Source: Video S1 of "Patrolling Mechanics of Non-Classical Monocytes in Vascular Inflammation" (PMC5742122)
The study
The authors review how intravital microscopy is used to study the behaviour of non-classical monocytes inside blood vessels of living mice, including labelling, imaging, kinetic analysis and differences between vessel types in health and inflammation.

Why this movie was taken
It illustrates imaging of a large artery in an atherosclerosis model, the carotid artery of an anaesthetised CX3CR1-GFP/ApoE-knockout mouse. The text cites it when discussing apoE-knockout mice on western diet; the caption does not state the diet. It uses a pulse-triggered two-photon system (ILTIS) without physical restraint of the vessel; heart rate about 300/min. Green: GFP from the CX3CR1 locus, high in non-classical monocytes, intermediate in classical monocytes, and also present in some other leukocytes and tissue macrophages. Red: dextran in the blood; a gap in it can mark a cell inside the lumen. Blue: collagen (second harmonics). Blood flows right to left. Single panel; the printed clock runs from 00:00 to 22:35 (apparently min:s), 485 frames, about 2.8 s apart if evenly spaced. No scale given.

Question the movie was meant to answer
How do GFP-positive cells behave at the wall of this artery over time, and how do they move relative to blood flow?

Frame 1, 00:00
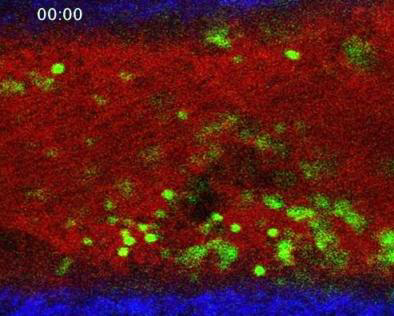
The carotid is a high-shear artery: its endothelium normally holds few leukocytes, and its strength comes from a collagen-rich wall, which borders the dextran-filled lumen on both sides here. Loss of ApoE raises plasma cholesterol, and in such mice lipid retention activates the endothelium, which displays adhesion molecules and chemokines that capture monocytes; some enter the intima and become macrophages. Non-classical monocytes can also crawl along endothelium, using integrins to resist flow. The movie asks which GFP-positive cells stay, crawl or leave, and whether blood flow sets their direction.

This wall is already heavily populated, and unevenly: GFP-positive cells crowd toward one side of the vessel and are sparse elsewhere, suggesting a local inflamed or lesion-prone patch. Two forms stand out. Small, compact, bright cells lie against dextran and are probably monocytes attached to the luminal surface, since free cells in arterial flow should pass too fast to be imaged as sharp discs. Larger, irregular, mottled cells in clusters are probably intimal macrophages or dendritic-like cells, although GFP alone cannot establish identity. Dextran is weak beside the clusters, where tissue may bulge into the lumen or the focal plane may cut the wall. Movement cannot yet be judged.

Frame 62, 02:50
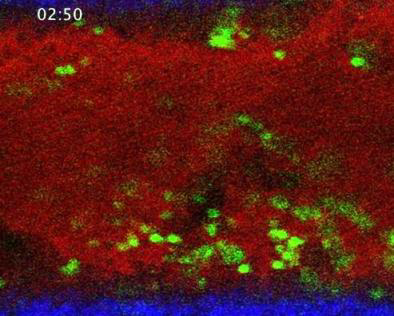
Several compact GFP-positive cells now behave as attached, slowly crawling monocytes, separating from a largely static background population. The cell beside the lower wall barely moved for about a minute and a half, then shifted roughly a cell diameter downstream. Near the opposite wall, two cells moved downstream by about one and two diameters, the faster one first seen at about 00:28. The gap and mottled cells meanwhile drifted upstream by over half a diameter, so tissue drift hides crawling rather than explaining it. Blood in a carotid would carry a free cell this far almost instantly, so adhesion, probably through integrins, must be restraining them. Downstream movement is not universal: a dim cell beside the lower cluster moved upstream from about 01:23, by about one diameter more than the tissue, so it is probably crawling against flow.

Other contacts are brief. One compact cell in the patch was gone by 00:28, probably detached. The mottled clusters kept their places, as expected of intimal macrophages. More compact cells crowd one cluster, suggesting local gathering, though a focal shift around 00:56 may have revealed some.

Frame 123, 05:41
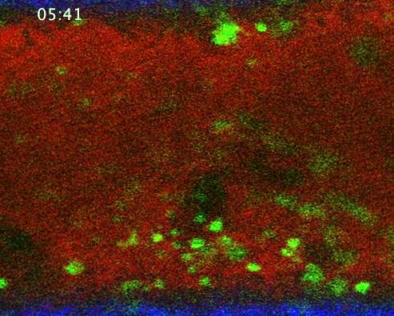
Attachment in the inflamed patch is proving conditional, and crawling cells tend to speed up before they are lost. The lower-wall crawler of the previous note slid about one more diameter downstream and was gone by about 03:07. At the opposite wall, one cell crept until about 03:32, covered over a diameter and a half in the next 11 s, then faded out by 03:49. Integrin bonds failing one after another would explain this, though focus could also hide a cell. Its neighbour held until 04:00, slid more than a diameter in about 14 s, then slowed again, as if bonds re-formed.

Near the lost crawler's old place, a different cell stayed beside its cluster until about 03:46, then crept over two diameters downstream, faster toward the end, while its neighbours barely moved. The dim cell that had gone upstream stalled, then crept about two diameters downstream from 04:11.

One of a paired couple held until about 04:20 and was gone by 04:31, as was a bright cell in the upstream cluster. A compact cell appeared beside the opposite wall's cluster by 05:13, and a streak then is probably a free cell.

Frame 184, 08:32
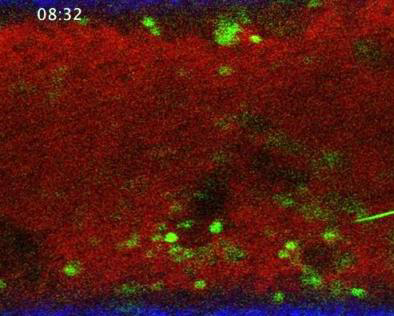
Flow-biased crawling now shows up at both walls, against neighbours that stay put. Beside the lower cluster, one bright monocyte-like cell crept steadily downstream by about two cell diameters, while the round cell next to it held its place, as did the mottled clusters. Adhesion is therefore set cell by cell, probably by how quickly integrin bonds turn over. The earlier crawler near the lower wall trailed a thin process upstream from 06:12 to 06:51, then jumped about a diameter around 06:57 without it, and was gone by 07:33. A rear tether giving way, followed by detachment, fits this sequence, though overlap with a second cell is possible.

In the upstream cluster, a bright cell held until about 07:45, then crept more than two diameters in under a minute. At the opposite wall, a cell first seen at 06:12 slid about a diameter and a half in 20 s, then only crept, and could not be followed past 08:18: capture followed by firmer adhesion would explain it. Another crawled about two diameters, faster toward the end. Isolated streaks at 06:37, 07:36 and 08:32 are probably free cells. The clusters' brightening at 06:37–07:05 is likely a focal shift, not recruitment.

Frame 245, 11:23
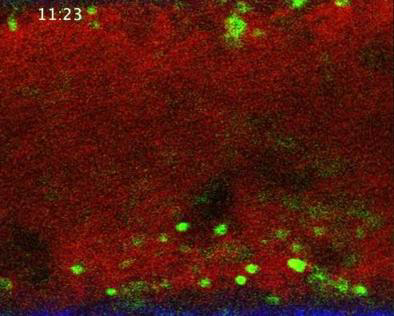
The patch now shows rolling as well as crawling and firm arrest. From 08:57 a round cell passed the upstream cluster and along the lower wall, mostly in hops of one to two diameters per 3 s with one leap of over six, if it is the same cell, and was gone by 09:19. Free arterial flow would not leave it visible so long, so brief bonds probably slowed it.

The crawler of the upstream cluster reached two stationary cells there by about 09:11 and overlapped them until 10:01. What is probably the same cell then left on their downstream side, covering two diameters in 14 s before slowing and creeping nearly two more by 11:23; the pair stayed put. A thin streak touched it only at 10:55. Capture is visible too: a bright cell stopped beside the cluster at 11:00, and another arrived ahead of the crawler and stopped by 11:20.

The bright crawler beside the lower cluster stalled until about 09:28, edged downstream and was gone by 11:23, probably detached, while its round neighbour and a second compact cell held. At the opposite wall the earlier pair left and two cells downstream held, though collagen there receded and mottled cells dimmed, so focus may contribute.

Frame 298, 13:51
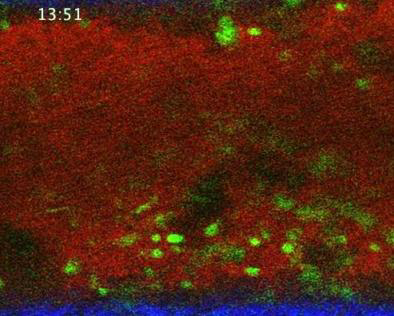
Arrest, rolling and renewed arrest now follow one another in the same cells. Three bright cells lined up near the lower wall by 12:13, and barely moved for over a minute. Then the most upstream one rolled past the middle cell, more than three diameters in about 11 s, and was lost by 13:43. The most downstream one let go at about 13:32, covered some seven diameters in under 10 s, and stopped again below a small stationary cell, where it still held at 13:51. The middle cell shifted only with the tissue. Bonds that fail and re-form would produce this, so sudden disappearance can mean a short move along the wall rather than return to the circulation.

In the upstream cluster, one cell crept about four diameters by 12:30, stopped against a held cell, hopped two diameters at 12:55 and stayed. A large bright cell appeared by 13:32 just upstream of the small stationary one, and a second compact cell joined the one beside the opposite wall's cluster at 13:20; both were probably captured. The cell beside the dextran-poor gap held.

The apparent crowding from about 12:02 is probably not recruitment: collagen and mottled wall cells brightened together, so the focal plane likely shifted.

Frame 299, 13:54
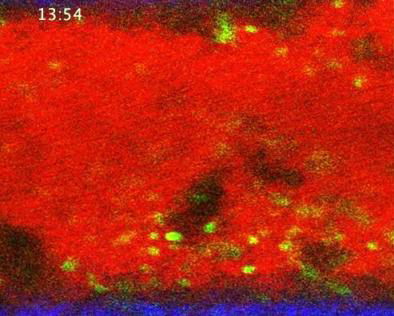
The attached cells do not respond as the dextran signal more than doubles across the lumen within one frame, about 3 s, while GFP and collagen stay level. A fresh dose could mix through a fast artery this quickly. But the signal also rises 1.7- to 1.9-fold where plasma is scarce, in the gaps and the collagen-rich wall, and dextran should not cross the wall in 3 s. A detector change is therefore at least as likely, although stray light from brighter plasma could contribute.

The gap beside the lower cluster, the one farther upstream and the one at the downstream wall stay darker than the lumen, as expected if tissue bulges into the lumen or the focal plane cuts the wall. Weak GFP inside the first gap fits a cell within that tissue.

The compact monocyte-like cells kept their places, with only a small shared shift that fits tissue drift. By contrast, the thin streak and the thicker slanted one nearby are gone, as expected of unattached cells carried past by flow.

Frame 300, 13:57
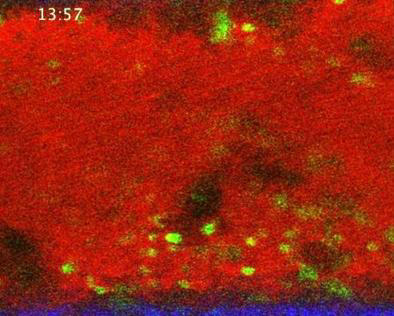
The dextran signal falls partly back within about 3 s but stays about twice its level at 13:51, and the collagen signal in the lower wall falls with it. Dextran, collagen and GFP have risen and fallen together through long stretches of the movie, so this dip probably reflects a small change in depth or pulse phase rather than tracer washing out. The loss is strongest in mid-lumen, while the signal rises slightly along parts of the wall, which a slightly different section through the artery could also produce. The step at 13:54 therefore persists so far, whether from added tracer or a detector change.

The compact monocyte-like cells do not respond. They keep their places beside the lower cluster and at the opposite wall, and cells at the two walls shift only slightly apart. They are probably being carried by slight wall movement with the pulse rather than crawling. The plasma-excluding gaps also persist, supporting fixed tissue or the wall there.

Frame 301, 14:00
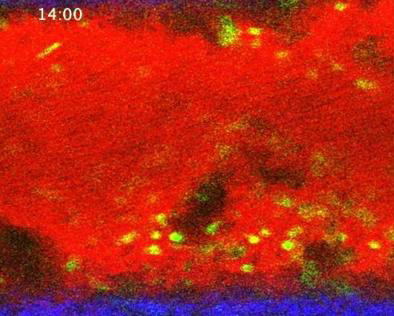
The dextran signal rises again within about 3 s, and this time the wall visibly changes with it: collagen broadens and brightens at both walls, the gap beside the lower cluster enlarges, and cells at the two walls move slightly toward each other. A shift in pulse phase or focal depth is therefore the likeliest cause, rather than another dose of tracer. The artery is probably imaged in a narrower state or at a plane farther from its widest section.

Several compact monocyte-like cells beside the lower cluster brighten in their existing places, while cells nearer the lower wall dim. That exchange fits refocusing rather than recruitment or loss. Most cells also share a small upstream shift, too coordinated to be crawling, so firm attachment persists. The new streak near the opposite wall is probably a free cell passing in flow.

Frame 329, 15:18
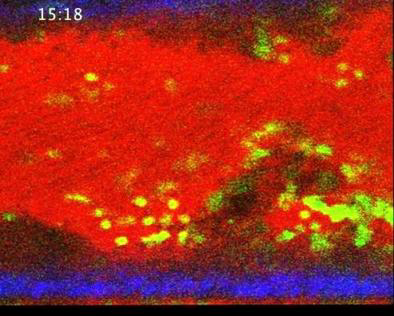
The artery wall is moving through the imaging plane, and the attached monocyte-like cells move with it. Gap, walls and cells shifted upstream together by more than three cell diameters by about 15:00, which is tissue motion, not crawling. The section changed too. Collagen of the lower wall advanced toward the lumen by 14:36, withdrew by 14:53 and advanced again by 15:18, and the crowd downstream of the dextran-poor gap followed: bright near 14:36, mostly faded at 14:53–15:04, then back in a similar arrangement. Bright cells of the upstream cluster did the same. Capture and release would not rebuild a pattern so closely, so most of these cells probably held position for about 40 s.

The brightest cell beside the gap moved slightly downstream relative to it, possibly a slow crawl. Upstream, two compact cells closed into one elongated body by 14:39, touching or overlapping.

A sudden appearance or loss in one frame is therefore weak evidence for capture or detachment, unless the cell can be followed as it arrives or leaves.

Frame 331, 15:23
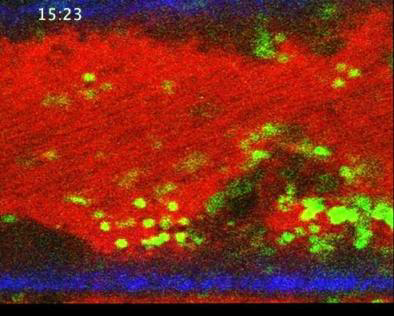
The attached monocyte-like cells stay firmly in place. The crowd downstream of the dextran-poor gap keeps its arrangement, including the elongated cell, and so do the faint cells that appear to lie in mid-lumen. Free cells there would be swept away, so these are probably held on wall just outside the plane.

The change comes almost entirely in the last 3 s. Dextran dims across the lumen, but by nearly the same amount as in gaps that exclude plasma, so this is probably a shift in detector level rather than loss of tracer. The lower wall's collagen band narrows too, while most GFP signals persist, so a slight shift of the wall is also likely. In the upstream cluster, the joined bright bodies separate, and the end nearest the gap now touches the small round cell below it, which barely moved. This is probably overlapping cells cut at another depth, though a rapid shape change is possible.

Slanted dark streaks in the plasma could be fast red cells excluding dextran.

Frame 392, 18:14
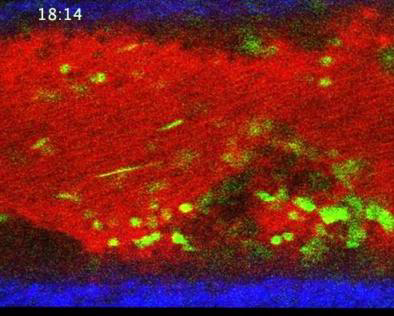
Monocyte-like cells are crawling downstream again, while the wall itself drifts about one diameter downstream until about 16:45. Above the dextran-poor gap, one elongated cell advanced about two and a half diameters by 16:19, or about one and a half relative to the tissue, slowing toward the end. It then dimmed abruptly; detachment and a change of depth cannot be separated.

Afterward the tissue is steadier. In the upstream cluster, one compact cell crept about a diameter toward a lower neighbour that stayed put. Another, nearer the gap, moved a similar distance and stretched along the flow, as the large bright bodies held. Integrin turnover probably differs from cell to cell, with shear biasing direction.

New cells lodge as well. At the opposite wall, one appeared at 15:46, crept over a diameter toward a neighbour and settled, while a third cell beside the upstream pair was gone by 15:40; both pairs there then held. At the gap's downstream edge, a cell appeared at about 17:02 and stayed, probably captured, while a companion lasted only from about 17:44 to 17:55. Three flow-aligned streaks at 18:14 are probably free cells, showing how strongly attached cells must resist transport.

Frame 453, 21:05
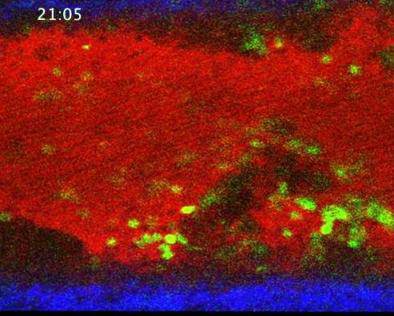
The inflamed patch keeps its firmly held cells while others crawl, lodge or let go. Below a bright round body with a tapered upstream process, a cell slid in from upstream at 19:02, moved nearly two diameters in about 11 s, then stopped by 19:13 and held: capture seen directly. Another body touched it by 20:59. A bright cell also arrived beside the upstream cluster at about 20:20, stretched at first, and stayed. Release is as abrupt: a long-held cell at that cluster was gone within seconds at about 19:10, and one in the crowd apparently slipped nearly two diameters at 20:23 and dimmed.

One monocyte-like cell left the upstream cluster's edge and crept about two diameters across the dextran-poor gap, faster at first, and was gone by 20:37. It probably crawled over the tissue surface, then detached or left focus, though entry into the tissue is possible. A dim cell seemingly in mid-lumen, so probably on wall outside the plane, crept more than four diameters downstream.

At the opposite wall, a cell first seen at about 19:40 crept about one diameter downstream. Of the downstream pair, one crept about a diameter before it was lost near 19:40, and the other dimmed.

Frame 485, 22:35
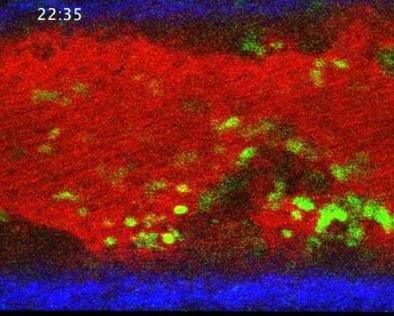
The patch ends as a reservoir of firmly held cells with a minority crawling, mostly downstream. The monocyte-like cell below the bright round one crept past it, downstream and partly across the flow, and reached the neighbouring cluster by about 21:50; the round cell barely moved. The body that had touched it from below was gone by 21:16. The bright cell at the gap's edge, held until then, rounded up and edged about half a diameter downstream, mainly after 22:04.

The dimmer cell just above it stretched and shifted about half a diameter upstream by 21:50, then rounded up there, while the surrounding tissue stayed put. Shear cannot push a cell that way, so flow probably biases crawling rather than dictating it.

At the opposite wall, a cell crept about one diameter downstream toward two others. Above the gap, a cell already present at 21:05 crept more than a diameter, downstream and toward the gap, and brightened unevenly, probably with focus. The dim mid-lumen cell kept creeping, nearly two diameters. The bright body seen downstream at 21:19 and the streak at 21:36 did not persist, fitting brief contact or free passage.

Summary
In this ApoE-deficient carotid, a locally crowded patch holds GFP-positive cells against fast arterial flow. Larger mottled bodies, probably intimal macrophages, kept their places, while compact monocyte-like cells arrested, crawled, rolled or disappeared, probably as bonds formed and failed. Slow crawling appeared by 02:50 and recurred throughout, often speeding up just before a cell was lost (03:04, 03:43, 06:57). From 08:57 to 09:17 a round cell moved along the wall in hops, as in rolling. Around 13:34 one arrested cell let go, rolled about seven diameters and arrested again. Captures were followed directly at 11:00–11:20, 19:02–19:13 and 20:20.

The dextran signal more than doubled at 13:54 and stayed high while slowly declining. It also rose where plasma is scarce, and the drop at 15:23 was nearly uniform, so detector changes are at least part of the cause. The cells did not respond. From 14:00 to 15:18 the wall moved by more than three cell diameters and changed depth; the crowd brightened and faded with the collagen, so apparent thinning and refilling of the patch are mostly focus.

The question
Largely answered for behaviour, not for identity. Most GFP-positive cells stay put for minutes. A minority crawl, typically one to four diameters within minutes and usually with the flow, much slower than blood; a few roll several diameters in seconds and may arrest again. The best evidence is movement past stationary neighbours after allowing for tissue drift: 02:50–05:41, 07:45–11:23, 17:00–18:14 and 19:02–21:50. Flow biases direction without dictating it: one cell moved upstream before 03:20 and then back downstream, and another stepped upstream by 21:50. In other work, monocytes in large arteries also crawl mainly with the flow, whereas in small vessels direction does not depend on it (PMC8485030). Brief streaks (08:32, 18:14) are probably free cells. Some losses remain ambiguous, and wall entry was not resolved, because one shifting plane can hide cells. GFP alone cannot show which are non-classical monocytes, and without a scale absolute speeds cannot be given.

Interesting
1. Neighbouring cells under similar flow behave differently: one crawls or rolls while another holds (08:32, 13:40, 21:50), and a released cell can re-arrest nearby. They could differ in subset, integrin activation or position on versus within the wall. Confident of the behaviour, unsure of the cause. Test with Ly6C labelling, selectin- and integrin-blocking antibodies and fast z-stacks.

2. Plasma-excluding gaps persist from 00:00 to 22:35, with weak GFP inside one and compact cells gathered downstream of it (15:23, 22:35). Early plaque could bulge into the lumen and create slower, disturbed flow that favours adhesion. Gaps: confident; plaque and flow effect: speculative, since an oblique section could look similar. Test with endothelial and lipid labels in 3D and with tracked beads.

3. Some cells showed thin or tapered upstream processes. One trailed a process from 06:12 to 06:51, then jumped about a diameter without it and was lost; another kept its process from 18:14 to about 21:00. These could be rear tethers that slow release under shear. Low to moderate confidence, because overlapping cells could mimic them. Test with membrane labelling, faster volumetric imaging and integrin blockade.

